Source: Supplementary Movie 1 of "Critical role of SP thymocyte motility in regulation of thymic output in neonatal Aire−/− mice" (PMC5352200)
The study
The authors examine how T cells leave the thymus in young mice lacking Aire, a transcription factor of medullary thymic epithelial cells, compared with wild-type littermates.

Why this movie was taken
It belongs to a set comparing CD4 single-positive (CD4SP) thymocytes in thymic slices of different genotype and age, with or without CCL19. Here, most likely, the slice is from a 2-week-old Aire-/- mouse, without CCL19. Sorted wild-type CD4SP thymocytes labelled with CFSE (green) were loaded onto the slice 3 h before imaging; blood vessels are labelled with Dylight594-lectin (red). The field is described as medulla. Two-photon stacks of 13-17 planes, 2.5 µm apart, were taken every 20 s, 50-80 µm below the cut surface. Single panel, no printed clock; total duration is not stated. Scale bar 80 µm.

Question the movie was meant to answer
How do CD4SP thymocytes move within the medulla of this slice, in speed and displacement?

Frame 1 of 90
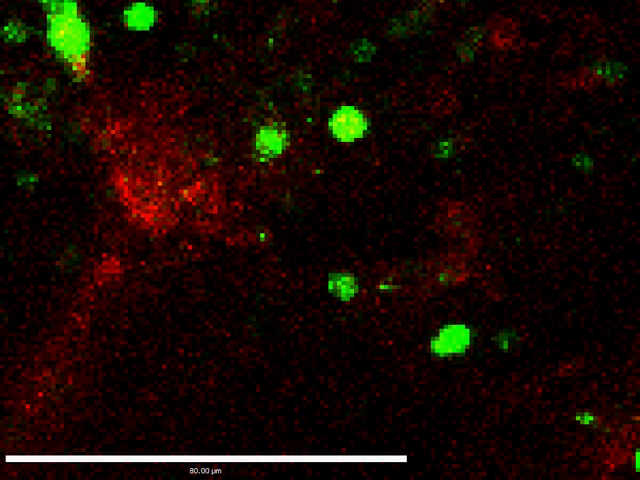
CD4 single-positive thymocytes, nearly finished T cells, have entered the medulla of a living thymic slice, where they would normally crawl among medullary epithelial and dendritic cells, scan for self-antigens and finally leave through blood vessels. In other work, medullary epithelial cells supply CCR7 ligands (CCL19, CCL21) that attract these thymocytes and stimulate their movement (PMC10325719), while the S1P receptor S1P1 is needed for mature ones to exit by the perivascular route (PMC6279407). Because the loaded cells are wild type, a motility difference between slices would point to the environment, here probably one lacking Aire, rather than to a defect in the thymocytes. A cut slice has no blood flow, so the movie tests crawling in the tissue more directly than exit itself.

Three hours after loading, CFSE-labelled cells lie well separated. The dark space between them is not empty; it should be packed with unlabelled thymocytes and stroma. Most bright cells are round and about 6–8 µm across, and one is oval, a shape that may mean polarised crawling. The elongated profile beside the vascular patch covers more than twice the area of a round thymocyte and its tapered tip also gives signal in the lectin channel, so it is more likely touching cells or a larger phagocyte or stromal cell than one crawling thymocyte. Dimmer profiles are probably cells at the edge of the imaged depth, or fragments. Lectin marks a broad vascular patch, a narrower branch and, near the oval cell, a faint thin strand. Roundness alone does not prove arrest; speed and displacement need later frames.

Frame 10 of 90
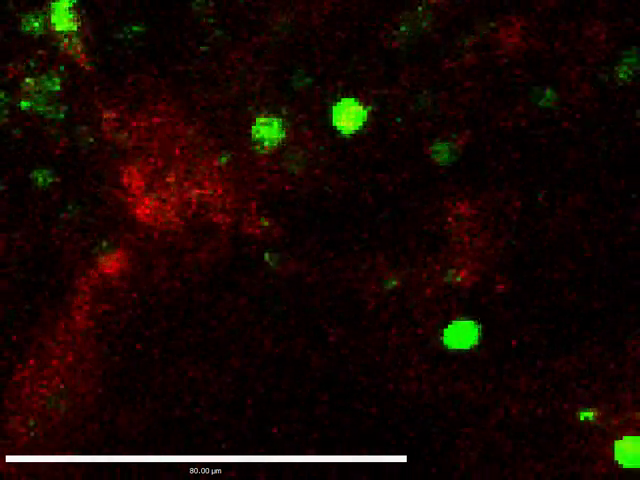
The CD4SP thymocytes move very unevenly: a few crawl while their neighbours stay almost in place. The central cell crawls about 7 µm toward the large lectin-labelled vascular patch in roughly 80 s (at 20 s per frame), near 5–6 µm/min. It then dims to a small remnant, apparently continuing the same way. Nearby cells stay bright, so it probably moved out of the imaged depth rather than losing CFSE. Its actin-driven crawling shows that the slice can support movement, but one approach does not show attraction to, or entry into, a vessel.

The round cell near the elongated one also fades almost in place, probably moving in depth. The elongated cell holds its position, then withdraws several micrometres from the vascular patch late in the interval. Two round cells and the oval one shift only about 2 µm, part of it tissue drift, so the oval shape did not mark sustained crawling. The slow cells may be adhering to unlabelled stroma or receiving little chemokine stimulation; these frames cannot distinguish these.

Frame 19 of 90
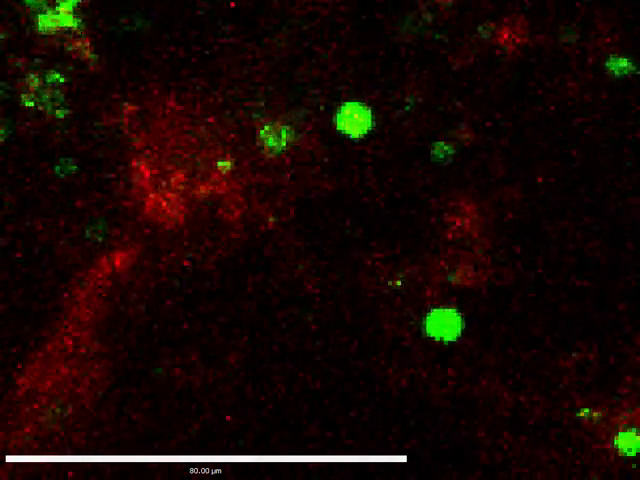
The CD4SP thymocytes remain a mixed population, and one that had been parked starts to move. The formerly oval cell, now round and about 11 µm from the brightest part of the thin lectin-labelled strand, moves about 5 µm relative to the parked upper round cell over roughly 3 min, mostly in the second half, while that cell shifts only with the tissue. This strand-side cell stays rounded, so this is probably a slow, hesitant start or a push from surrounding cells rather than sustained polarised crawling.

A dim cell rises into the imaged depth beside the narrower vessel branch, runs about 7–8 µm along it in some 40 s (near 12 µm/min), then turns about 5 µm away as it fades. This is probably a fast crawler patrolling past the vessel rather than homing to it. Another dim cell edges about 4–5 µm toward the vascular patch, partly carried by drift. With different headings, these cells show no shared pull toward vessels.

The cell next to the patch dims almost in place as its neighbour stays bright, favouring movement in depth over bleaching. The elongated profile broadens and loses its taper, either by remodelling or because two cells are touching.

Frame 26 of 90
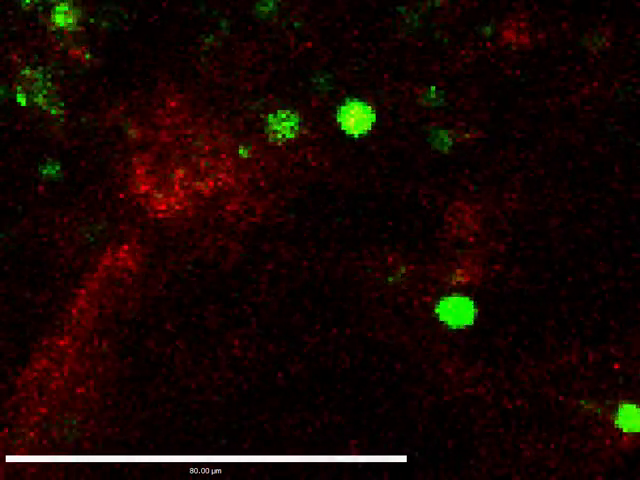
The brightest CD4SP thymocytes now mostly creep rather than migrate, while a dim one runs fast beside the vessel. The strand-side cell covers another 3–4 µm in about 140 s, near 1.5 µm/min, ending within 7–8 µm of the brightest lectin spot on the thin strand. It flattens slightly as it goes, which suggests weak actin-driven crawling, although pressure from unlabelled neighbours could do the same. The round cell near the field's lower corner shifts about 5 µm, partly in one step, drawing level with a small companion that is probably a fragment. Vessel landmarks move less than 1 µm, so drift does not explain either. The upper round cell remains parked. In other work, CCR7 promotes rapid motility of mature CD4SP thymocytes (PMC10325719), so slow creeping is not their only mode.

A dim cell beside the narrower branch moves about 10 µm in 20 s (near 30 µm/min, if it is one cell), comes within a few micrometres of the lectin signal, then turns back into the tissue over the next 80 s. It reaches the vessel wall region without lasting attachment. Beside the vascular patch, the dimmed cell regains some CFSE signal and a rounder outline while moving about 3 µm, supporting a change of depth over bleaching. The formerly elongated profile shrinks, by one cell leaving or by movement in depth.

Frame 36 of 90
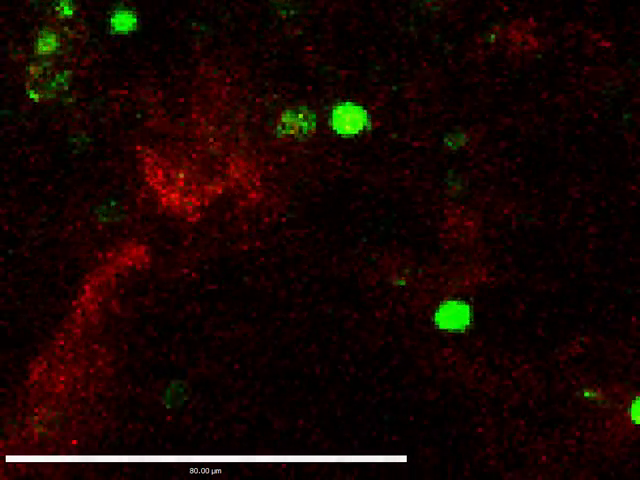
The CD4SP thymocytes mostly show short, interrupted steps. Beside the patch, the long-parked upper round cell shifts about 3 µm toward its dim neighbour within some 40 s, while the strand-side cell hardly moves. Since the rest does not shift with it, this is probably a brief crawl or a push from unlabelled cells. The corner cell slips beyond the field edge and returns, gaining little net displacement.

On the far side of the patch, a bright profile stretches, then separates into a small remnant and a body that travels about 5–6 µm, almost all in the last 100 s, near 3 µm/min. This could be two touching cells parting, or one crawling cell that left a tail. A dim cell nearby moves at a similar pace, but the patch and vessel tip shift up to 2 µm, so tissue movement contributes. Another cell brightens almost in place, evidently rising into the imaged depth. Headings still differ, and none visibly enters a vessel.

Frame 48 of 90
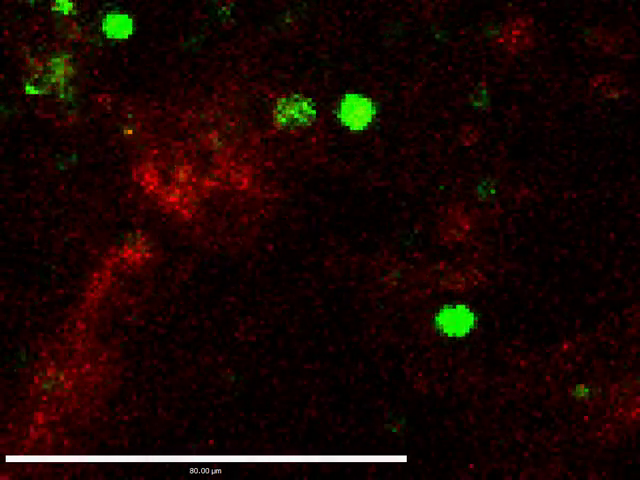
The CD4SP thymocytes alternate short, brisk steps with pauses, so instantaneous speed exceeds net displacement. The corner cell swings 4–5 µm one way and then most of the way back, each within about 40 s, before leaving the field sideways, while the small profile beside it stays put. That excludes tissue drift and suggests repeated turning, or a cell held loosely in place. Beyond the thin lectin-labelled strand, two dim cells make 4–6 µm steps between stops, while the strand-side cell shifts back and forth by 2–3 µm for only about 1 µm net.

A dim cell in the gap between the vascular patch and the narrower branch moves about 9 µm in 240 s, near 2 µm/min, until its CFSE overlaps the branch tip. This is the slowest and steadiest vessel approach so far; it may be perivascular, or only above or below the vessel, and entry is not resolved.

Beyond the patch, the body that had separated advances 5–6 µm in 80 s and merges visually with a ragged neighbour, perhaps making contact.

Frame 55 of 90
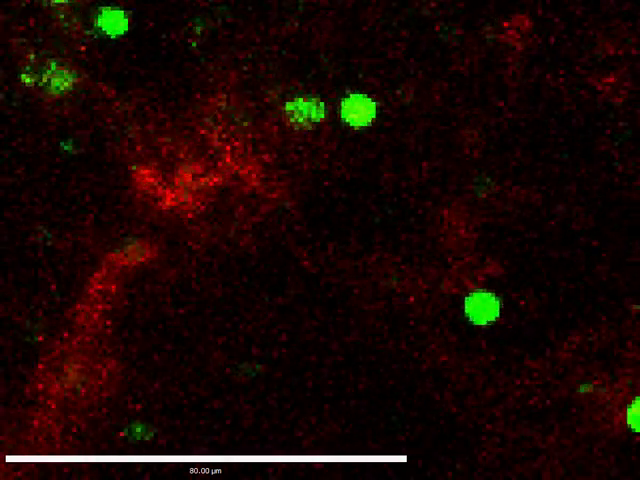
The strand-side CD4SP thymocyte resumes crawling, confirming that long pauses are reversible here. It creeps about 1.5 µm in the first minute, then covers about 4 µm in 80 s, near 3 µm/min, while the lectin-labelled strand and small fragment-like profile nearby shift little. Its outline changes from slightly flattened to round, so its body shows no polarised crawling shape; any thin protrusions would be unresolved.

A dim cell brightens into the imaged depth beside the narrower vessel branch and moves about 5–6 µm toward it in some 80 s, near 4 µm/min, stopping short of visible overlap. Faint CFSE persists at the branch tip, where the earlier arrival may be lingering, but still without resolvable entry. A round cell, probably the corner cell, edges back into the field, again favouring reversal over net displacement. Beside the patch, the dim cell closes on its nearly stationary neighbour by about 2 µm; the ragged group now resolves into a rounded body and small remnant, so lasting contact there remains unproven.

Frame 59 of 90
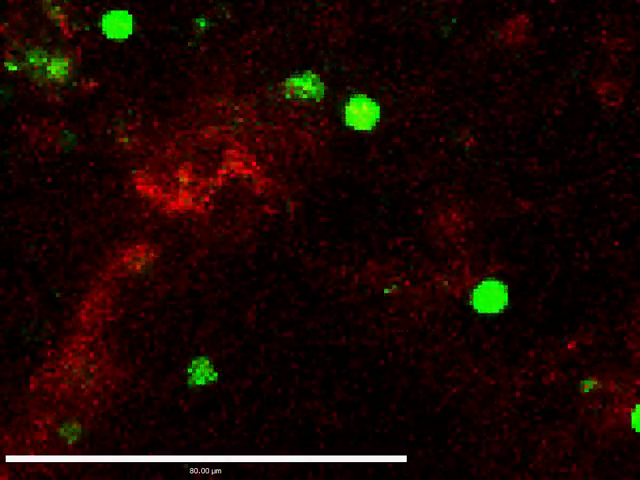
Two dim CD4SP thymocytes now crawl fast, so this medullary environment supports brisk migration and the bright parked cells do not represent the whole population. The cell that had stopped short of the narrower vessel branch covers about 13 µm in some 40 s, near 20 µm/min if it is the same cell, then pauses over the lectin signal for the next 40 s. Arrival followed by a stop fits perivascular adhesion, but it could also lie above or below the vessel, and entry is unresolved.

In the avascular tissue, another cell rises into the imaged depth and moves about 9 µm net toward the same branch in 80 s, near 7 µm/min. It elongates, then rounds up as it veers, as expected of actin-driven crawling with turning.

Beside the patch, the dim cell backs off about 2 µm from its parked neighbour in the first 20 s, then jumps 3–4 µm sideways in the last 20 s at unchanged distance, both arguing against stable contact. The strand-side cell creeps on at about 2 µm/min.

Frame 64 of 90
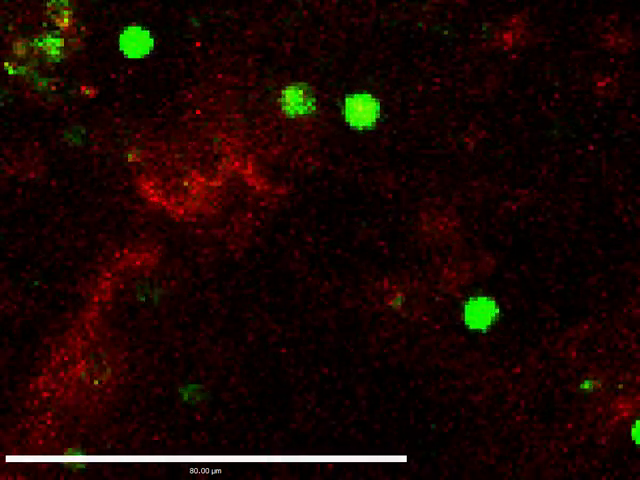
The vessel-associated CD4SP thymocytes keep searching rather than settling, which weakens the idea of stable perivascular adhesion. The dim cell that had paused over the narrower branch, if correctly followed, moves about 5 µm, turns back, then reverses again. Its path of roughly 18 µm in 100 s yields only about 5 µm net displacement along the vessel. The faint CFSE lingering at the branch tip seems to slip about 7 µm off the lectin signal, so that cell probably lay outside or above the vessel rather than exiting through it.

The strand-side cell creeps for 40 s, flattens briefly as it turns, then covers almost 5 µm in a minute, consistent with actin-driven repolarisation. Across the patch, a round cell advances about 5 µm in 60 s, then stops. The dim cell beside the parked one shifts 3 µm, fades and brightens again, a change of depth. The parked neighbour's stillness shows that these moves are not whole-field drift.

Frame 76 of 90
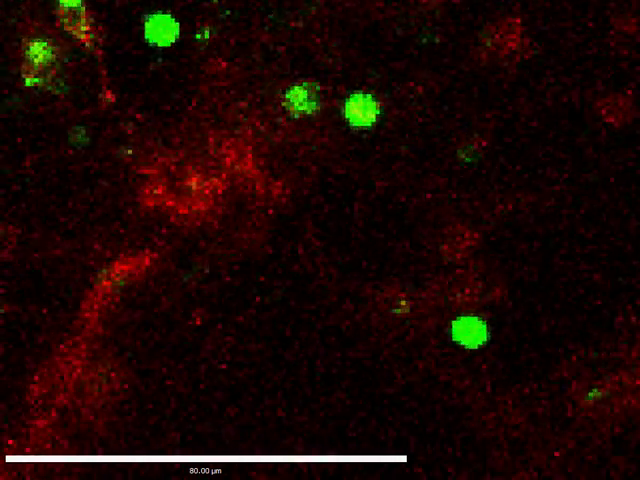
The CD4SP thymocytes keep making short, redirected steps, and local tissue movement inflates at least one of them. The strand-side cell shifts one way, reverses, covers about 4–5 µm in 80 s, then slows to roughly 1 µm/min. Its small neighbouring fragment drifts only about 1.5 µm, so part of this is probably real crawling with turning.

Beyond the patch, the round cell moves about 5–6 µm in 240 s, but a nearby lectin spot shifts about 4 µm the same way, so much of this may be passive. The parked pair barely moves.

A dim cell advances about 9 µm toward the narrower branch in 120 s, fastest near the end. Two dim profiles then become one, and faint CFSE finally overlaps the branch. Identity is uncertain; entry remains unresolved. Another cell rises into the imaged depth and stays nearly in place, so dim cells are not uniformly fast. The corner cell leaves the field again.

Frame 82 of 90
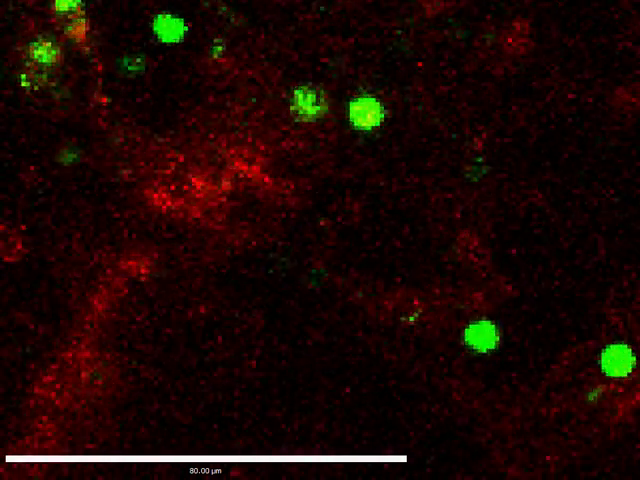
A round CD4SP thymocyte at the field's edge shows how a fast step can yield little displacement, though it may not be the corner cell followed before. It appears grainy about 18 µm along the edge from where the corner cell left, then becomes fully bright as it moves about 4–5 µm within 20 s (near 13 µm/min), so it probably rose in depth as well as moved laterally. It then backtracks about 3 µm over 40 s while the fragment near it stays put. An overlapping clip of the same recording shows the corner cell still just beyond the edge 20 s earlier, about 15 µm away. Joining the two would need some 45 µm/min, so either a second cell surfaced as the first sank, or a loosely held round cell was displaced; crawling with turning is only one possibility.

Beside the upper round cell beyond the patch, a dim thymocyte emerges and moves about 4 µm away in 40 s. Another dim one creeps 4–5 µm against the local drift in 120 s, and a very faint one, just traceable, heads away from the narrower branch at about 5 µm/min. The strand-side cell's 2.5 µm shift matches its neighbouring fragment's, so it is probably mostly passive. CFSE fades over the branch, which does not show entry.

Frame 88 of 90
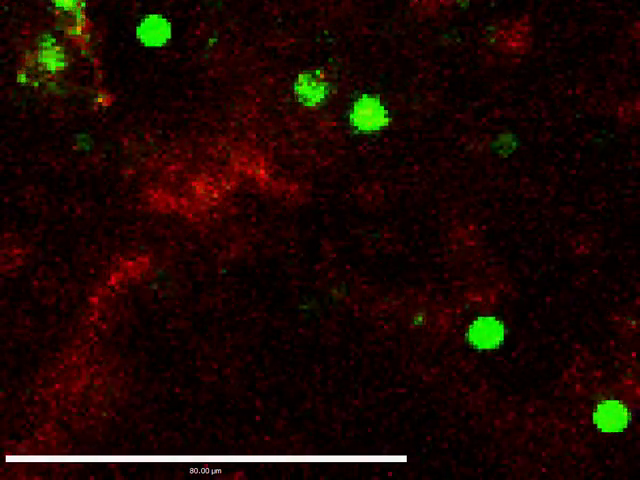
The round CD4SP thymocyte at the field's edge gains ground after its backtracking; if it is the earlier corner cell, tight tethering is an unlikely reason for its reversals. It moves about 2 µm, then jumps about 7 µm within 20 s (near 21 µm/min), pauses and creeps 3–4 µm further, for about 11 µm net in 120 s. The strand-side cell and its fragment shift only 1–1.5 µm, so this is not whole-field drift. An actin-driven burst is possible, but the cell stays round throughout, so displacement of a loosely held cell or local tissue slip is not excluded. The jump brings it against its small companion, which then disappears, perhaps hidden by the cell or out of the imaged depth.

Elsewhere, steps are shorter. The round cell beyond the patch moves about 3 µm toward the ragged group in 40 s, then stops, and the dim cell beside the parked one moves about 2.5 µm in the last 40 s. A dim cell vanishes and one reappears about 7 µm away, but identity is uncertain. No vessel entry is resolved.

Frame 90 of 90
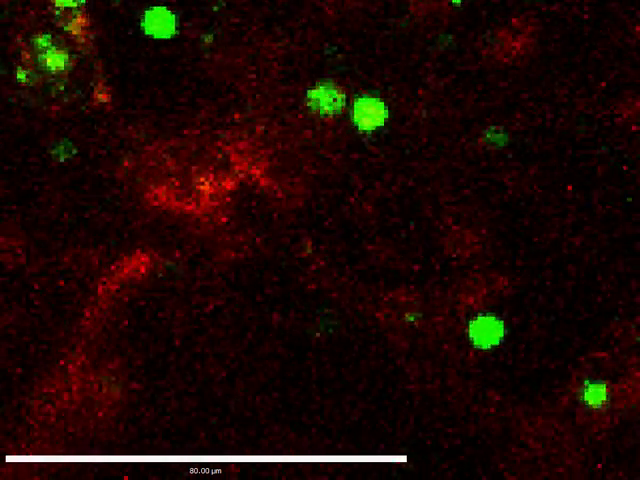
The CD4SP thymocytes end the movie still alternating short steps with pauses. The round cell at the field's edge moves about 3 µm in 20 s, reversing its previous creep, then turns and covers nearly 4 µm in the next 20 s (roughly 9–12 µm/min). Its CFSE profile shrinks from about 7 to 5 µm, so it is probably also leaving the imaged depth. It ends over the spot its small companion had occupied, so the fragment may be hidden beneath it; the small knob on the cell could be that fragment or a protrusion.

The dim cell beside the parked one steps almost 4 µm back toward it, then stalls just short of contact, suggesting intermittent encounters. Another dim cell beyond the patch waits, then moves about 4 µm away. The strand-side cell stays put.

Motility is thus intermittent, often with little net gain, and no vessel entry was resolved. Attributing this to missing Aire requires comparison with a wild-type slice.

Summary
CD4SP thymocytes crawl by actin-driven movement among medullary epithelial cells, dendritic cells and vessels; in other work, CCR7 promotes their rapid motility (PMC10325719) and S1P1 is needed for exit (PMC6279407). Over about 30 min, the labelled cells mostly alternated short steps with pauses. By 3 min, one cell had crawled at 5–6 µm/min while neighbours stayed parked. Between 3 and 12 min, the bright strand-side cell, near a thin lectin-labelled strand, started, crept and stopped, while dim cells ran beside the narrower branch and turned away; by 18 min the strand-side cell had resumed, so long pauses are reversible. At 18–21 min, dim cells near the branch moved at roughly 7–20 µm/min, but one doubled back: 18 µm of path gave about 5 µm net. From 21 to 27 min, steps, reversals and tissue drift mixed. Between 27 and 29 min, a round cell at the field's edge, not certainly the corner cell seen shuttling earlier, advanced about 11 µm. Headings varied, and no vessel entry was resolved. Many cells stayed rounded, so shape predicted movement poorly.

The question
The movie answers partly. Most trackable cells moved slowly or intermittently, often at 1–4 µm/min while stepping, with occasional bursts of 7–21 µm/min, perhaps 30 (frames 20–21, 55–59, 79–90). Displacement was small: the parked upper round cell shifted about 5 µm and the strand-side cell about 7 µm from roughly 60 µm of path (mean near 2 µm/min), net shifts similar to those of local landmarks. Few cells could be followed throughout, and fast, dim cells left the imaged depth, so population speed is probably underestimated. The supplement lists this as the 2-week Aire-/- slice, but the file numbered as its Aire+/+ counterpart shows an overlapping part of the same recording, frame for frame, displaced about 58 µm. These two files therefore cannot supply an independent control, and the movie alone cannot show an effect of missing Aire.

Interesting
1. The fastest cells were dim, while the brightest often parked (frames 20–21, 55–59). This may reflect subsets, label damage or simply depth. Confidence is moderate in the pattern and low in its cause. Track cells in 3D with a viability dye and maturation markers (CD69, CD62L), and repeat with another label.

2. The dim cell beside the parked one went from about 16 to 9 µm away, centre to centre, with retreats and returns (frames 1, 55, 76, 90). They may share an unlabelled stromal or dendritic-cell niche; chance or tissue slip is possible. Confidence is low. Label dendritic and epithelial cells, then compare repeat encounters with randomised tracks.

3. Small CFSE fragments persisted, and a ragged group near the vascular patch gave signal in both channels. Phagocytes may hold debris from dead thymocytes, crawling cells may shed pieces, or the group may include dendritic cells, which are brightly autofluorescent in thymic slices (PMC6277225). Confidence is high that the profiles persist, low in their origin. Test with an unloaded slice, macrophage and dendritic-cell reporters, annexin V and a membrane label.

